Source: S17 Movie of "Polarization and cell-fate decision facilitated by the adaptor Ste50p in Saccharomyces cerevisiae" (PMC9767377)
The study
The authors expose yeast to mating pheromone (α-factor), which can make cells arrest in G1 and grow a mating projection called a shmoo. They follow single cells by time-lapse microscopy, recording cell shape and the amount and location of Ste50p, an adaptor in the pheromone signalling pathway.

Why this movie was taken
It is one of a set of example movies of individual cells or mother/daughter pairs, used to sort the responses seen in one treated population. The cells lack the chromosomal STE50 and BAR1 genes and carry GFP-tagged STE50 under its natural promoter on a low-copy centromere plasmid. Treatment is 2 µM α-factor. Left panel: Ste50p-GFP fluorescence (green; brighter means more Ste50p). Right panel: the same field in DIC, showing cell shape. The paper gives 10 min intervals for its time-lapse imaging and eight hours for this set; 49 frames fit that. No clock or scale bar is visible in the frames supplied.

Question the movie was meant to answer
Over hours in pheromone, what happens to the cell's shape, and do the level and distribution of Ste50p-GFP change?

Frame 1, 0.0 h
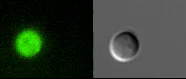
The system is a single haploid a-type budding yeast cell deciding what to do about a potential mate. α-factor binds the receptor Ste2p and frees Gβγ, which recruits Ste5p and activates Ste20p. Ste50p binds the MAPKKK Ste11p and helps bring it to the membrane, where Ste20p can activate it; Ste11p then signals through Ste7p to Fus3p and Kss1p. In other work, this cascade induces mating genes, arrests the cycle in G1 through Far1p, and directs Cdc42p and actin to one cortical site, where a shmoo grows. Without Bar1p, the protease that degrades α-factor, this cell cannot clear the pheromone, so the stimulus should persist. The tagged Ste50p is its only Ste50p, though plasmid copy number may make its level vary between cells.

At the start the cell is round and unbudded, with no projection, which fits G1 but does not prove arrest. Ste50p-GFP is already plentiful and fills the cell almost evenly, as expected of a mostly cytosolic adaptor; slightly dimmer patches may be organelles such as the vacuole. One small brighter patch lies at the edge, but a single frame cannot show whether it is a real cortical cluster. No growth site is evident, so the test is whether this uniform pool changes as the cell polarises.

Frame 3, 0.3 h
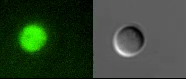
The cell has not yet committed visibly to a growth direction: after about 20 min it is still round and unbudded, with little or no change in size. This does not mean it is ignoring the pheromone. In other work, Fus3p and Kss1p are activated within minutes, whereas a shmoo usually takes an hour or more, because the cell must first reach or hold G1, express mating genes and build a stable Cdc42p site that directs secretion.

Ste50p-GFP remains spread through the cell, so most of the adaptor is probably still cytosolic, and any small fraction helping Ste11p at the membrane would be hidden by this pool. The bright edge patch was already gone at 0.2 h, which argues against a lasting cortical cluster. The cell looks brighter at 0.3 h, but the background rises too, so new Ste50p synthesis cannot be claimed yet; a continued rise above background would support it.

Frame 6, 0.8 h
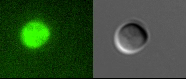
The cell has now broken symmetry and begun growing toward one side. Its outline is nearly round at 0.5 h, but by 0.7 h one flank bulges slightly, and by 0.8 h the same flank is a blunt corner. The growth site has therefore held its place for at least 10 min. Underneath, Gβγ, through Far1p and Cdc24p, is probably concentrating active Cdc42p there, so that actin cables deliver wall and membrane to that patch. The bulge merges broadly with the cell body without a neck, which favours an early shmoo over a bud, though later growth must confirm it. Starting within about 50 min suggests the cell was already in G1.

Ste50p-GFP fills the bulge without forming a distinct tip cap. Dimmer areas now stand out inside the cell and may be vacuoles excluding the adaptor. The rise above background has not continued: the typical signal stays within about 5% of its starting value from 0.0 to 0.8 h, so the apparent brightening comes from the rising background. Because the cell's footprint has grown by about a tenth over the same time, Ste50p has probably been made about as fast as growth dilutes it, though part of the cell already reaches the display limit.

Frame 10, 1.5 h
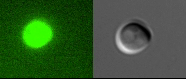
The cell keeps growing from the flank it chose earlier, but slowly and broadly. Over about 40 min it lengthens only slightly toward that side, and the blunt corner becomes a little more pronounced, giving a lopsided, broad-shouldered outline. With the site held since 0.7 h and still no neck, an early shmoo remains more likely than a bud. The polarity patch is probably stable but wide or wandering locally, so wall and membrane are delivered over a broad area instead of a narrow tip; uniform pheromone offers no gradient to sharpen it.

Ste50p-GFP now reaches the display limit through nearly the whole cell from 1.0 h. This is not evidence of accumulation, because the background has risen so far that even the starting level of Ste50p would now reach the limit; a rise is possible but cannot be seen. Saturation would also hide a tip cap or organelle exclusion. Round bodies, probably vacuoles, appear inside by DIC at 1.2–1.5 h, but they do not clearly match the earlier dim patches, which weakens my vacuole explanation for those.

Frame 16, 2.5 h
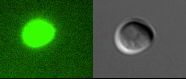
The cell is still building out the flank it chose at 0.7 h, and it has become an egg-shaped, broadly polarised cell rather than one with a narrow shmoo. From 1.5 to 2.5 h it lengthens gradually, by roughly a tenth, along that axis, while its width barely changes, so most new wall and membrane is probably still delivered to one side. The site keeps its direction, so any wandering of the Cdc42p patch must be confined to this broad end.

No bud or neck has appeared in 2.5 h, longer than a typical cycle in rich medium. Continued growth without budding supports Far1p-dependent G1 arrest, though nuclear state is not visible. The vacuole-like bodies shift between frames without a lasting trend.

Ste50p-GFP fills the enlarging end too, so the adaptor pool extends into new cytoplasm. It stays at the display limit, so whether synthesis outpaces dilution by growth, or Ste50p concentrates at the tip, remains hidden.

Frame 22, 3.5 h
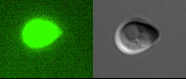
The cell has sharpened its polarity and is now forming a true shmoo, tapering from an egg into a pear with a pointed tip on the flank it has used since 0.7 h. It lengthens by about a tenth, no faster than in the previous hour, while the body's width hardly changes; what changes is the shape of the growing end, which narrows most clearly after about 3.0 h. Active Cdc42p has probably settled into a smaller, steadier patch, so a similar amount of secretion and wall synthesis is focused on less surface. That weakens the idea of a permanently broad patch. The smooth taper, with no neck, now makes a bud unlikely.

A large round body, probably the vacuole though possibly the nucleus, stays in the rear half from about 3.0 h, away from the growing tip.

Ste50p-GFP follows the cytoplasm into the projection. At 3.3–3.5 h the very tip falls slightly below the display limit, as expected where the cell thins, giving no sign of a strong tip cap; weak enrichment remains possible. Saturation still hides total level changes.

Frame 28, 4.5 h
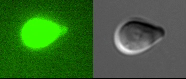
The cell is now extending a narrow projection instead of only tapering. The cell lengthens by about 15%, mostly at the tip and fairly steadily after 3.7 h, while the main body widens little. From about 4.2 h the end becomes a blunt, rounded nub with slightly concave shoulders. Such a nub requires growth to be confined to its end, so the Cdc42p patch has probably narrowed further, focusing exocytosis and wall synthesis there. The shoulders still run smoothly into the body without a clear constriction, so a shmoo remains much likelier than a bud.

Ste50p-GFP enters the nub but is dimmer there than in the body, and below the display limit, so its distribution can be partly judged. It shows no lasting bright cap, as expected of a mainly cytosolic adaptor in a thinner region; a small membrane-bound fraction could still go unseen. Saturation in the body still hides total level.

The large round body becomes indistinct by 4.5 h, through rearrangement or a focus change.

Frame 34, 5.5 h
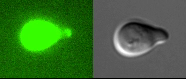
The cell is extending its nub into a short, blunt finger, the classic shmoo shape. It lengthens by about a tenth while the body hardly widens, and the shoulders become more concave, especially on one side from about 4.8 h. Growth is therefore still confined to the projection's end, probably by a stable Cdc42p patch and the actin-guided secretion it directs. The base remains broad in DIC, so this is not a bud neck, and a pheromone arrest now approaching six hours remains the likeliest state.

Ste50p-GFP now shows a hint of tip enrichment. At 4.7 h the projection is simply bright out to its end, but at 4.8 h the end is about a tenth brighter than the stalk behind it. The contrast is gone at 5.0–5.2 h, then clearest at 5.5 h, when the end is nearly a fifth brighter. Thinning toward the tip would not make the end brighter than its base, so some Ste50p may be gathering with Ste11p near the signalling site. Focus shifts, or an organelle excluding Ste50p from the stalk, could also explain it. Body levels remain hidden by saturation.

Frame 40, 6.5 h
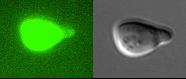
The cell keeps extending its shmoo, gaining a little under a tenth in length, mostly at the projection, so secretion probably still favours that end. The base remains broad and no bud appears. The rear, however, is changing shape: from about 6.0 h it flattens and one rear shoulder becomes angular, in both Ste50p-GFP and DIC. This could be a weak second growth site, perhaps because Cdc42p activity is no longer confined to the first tip. Slight rolling of the cell is an alternative, and only continued outgrowth would support a new projection.

Ste50p-GFP's tip enrichment is not steady. The end is bright at 5.5–5.7 h, still spot-like at 6.0 h, diffuse at 6.2–6.3 h and smaller but brighter at its end at 6.5 h. Ste50p may gather there intermittently, though focus could cause this. Body levels remain hidden by saturation.

Small granules shift within the rear cytoplasm without a lasting direction; they may be vacuole fragments or lipid droplets.

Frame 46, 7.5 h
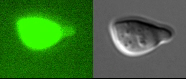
The cell is now growing mainly at its rear, so a second projection is probably starting while the first has almost stalled. The rear shoulder that became angular around 6.0 h pushes outward from about 6.8 h and is a blunt point by 7.5 h in both Ste50p-GFP and DIC. The cell lengthens by a little under a tenth, nearly all at this corner, while the first shmoo's tip and concave base barely change. This makes rolling less likely. Cdc42p and its secretion machinery have probably moved to the new site; in other work, cells lacking Bar1p at high α-factor in a pheromone gradient had made second projections by about 6 h (PMC2586657). No bud neck appears, so pheromone arrest still fits.

Ste50p-GFP fades from the first projection as growth there slows. Its end is slightly brighter than the stalk at 6.7 h, but not from 7.0 h onward, and by 7.5 h both have dimmed by about a third. Loss of the signalling patch would explain the lost tip contrast; because the stalk fades too, a change of focus or slight tilt probably contributes. Ste50p fills the new corner, but saturation there would hide any enrichment.

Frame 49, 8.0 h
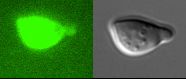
The cell is still sharpening its second growth site, but slowly. In both Ste50p-GFP and DIC the rear corner becomes a little more pointed and moves outward only slightly, while the first shmoo barely changes. The corner has now persisted for about two hours, so a new polarity site remains likelier than rolling, though it is still a point and not yet a full projection. No bud has appeared in eight hours, consistent with sustained pheromone arrest.

Ste50p-GFP does not gather again at the first tip: from 7.7 to 8.0 h its end and stalk are about equally bright and both well below their 6.7 h level. This fits an old site that has lost its signalling patch, though the adaptor still enters the projection with the cytoplasm. At 8.0 h the body just behind the projection falls below the display limit; an organelle excluding Ste50p, a focus change or a local decrease could explain this single frame.

Overall, the cell went from round to shmoo to probable second projection. Ste50p stayed abundant and mostly cytosolic, with temporary tip enrichment while the first shmoo was elongating; saturation leaves its later total level unresolved.

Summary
Α-factor acts through Ste2p and Gβγ on the MAP kinase cascade, in which Ste50p helps Ste11p become activated at the membrane. In other work this arrests cells in G1 and directs Cdc42p-guided secretion to one site. Without Bar1p, this cell cannot clear the pheromone.

The cell starts round and unbudded, with Ste50p-GFP throughout. It breaks symmetry by 0.7–0.8 h and grows broadly from that flank, becoming egg-shaped by 2.5 h. Growth then focuses, giving a pointed pear at 3.5 h, a nub from about 4.2 h and a short finger by 5.5 h. Keeping one site while narrowing it suggests the Cdc42p patch gradually tightened. From about 6.0 h a rear corner forms; by 7.5 h it is the main growing site, while the first shmoo nearly stalls. No bud appears in eight hours, consistent with sustained G1 arrest. Ste50p-GFP fills each new region, and is temporarily brighter at the first tip, briefly at 4.8 h and most clearly at 5.5–6.0 h.

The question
The movie answers the question partly. The shape change is clear: round at 0.0 h, lopsided at 1.5 h, pear-shaped at 3.5 h, a distinct shmoo at 6.5 h, with a second pointed corner at 8.0 h.

Ste50p-GFP distribution is partly answered. The adaptor stays throughout the cell body and enters the shmoo. Its tip is brighter than the stalk by up to nearly a fifth at 5.5–6.0 h and weakly at 6.5–6.7 h, but not from 7.0 h, when the whole first projection dims. Focus, tilt or organelles may contribute.

Ste50p level is answered only for the start. From 0.0 to 0.8 h the signal above background stays within about 5%, while the cell's footprint grows by about a tenth, so synthesis probably kept pace with growth; the apparent brightening is mostly rising background. From 1.0 h the body is saturated, and the background is high enough that an unchanged level would saturate too, so later increases or decreases are hidden.

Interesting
1. The cell begins a probable second projection at its rear, far from the first. Cdc42p may have left the old tip, or the two sites may compete; loss of Ste50p tip contrast by 7.0 h fits the first idea. In other work, cells lacking Bar1p at high α-factor in a gradient abandoned misdirected projections and made second ones by 6 h (PMC2586657). I am fairly confident of the outgrowth, less of its cause. Imaging Bem1p or Spa2p with Ste50p, at unsaturated exposure, would show whether polarity moves first and Ste50p follows.

2. The cell holds one direction for over two hours before its tip narrows, and narrows it at first without lengthening faster. Patch wandering may decrease, or wall synthesis may become focused. The timing is clear, the mechanism a guess. Tracking Cdc42-GTP and exocyst markers across α-factor doses would separate these.

3. The large round body, clear from 3.0 h to about 4.2 h, then fades from view, and several small bodies fill the cytoplasm by 6.5–8.0 h. Vacuole fragmentation or lipid droplet build-up during long arrest could explain this; confidence is low because focus varies. Vacuole-membrane (FM4-64) and lipid dyes, with z-stacks, would test it.

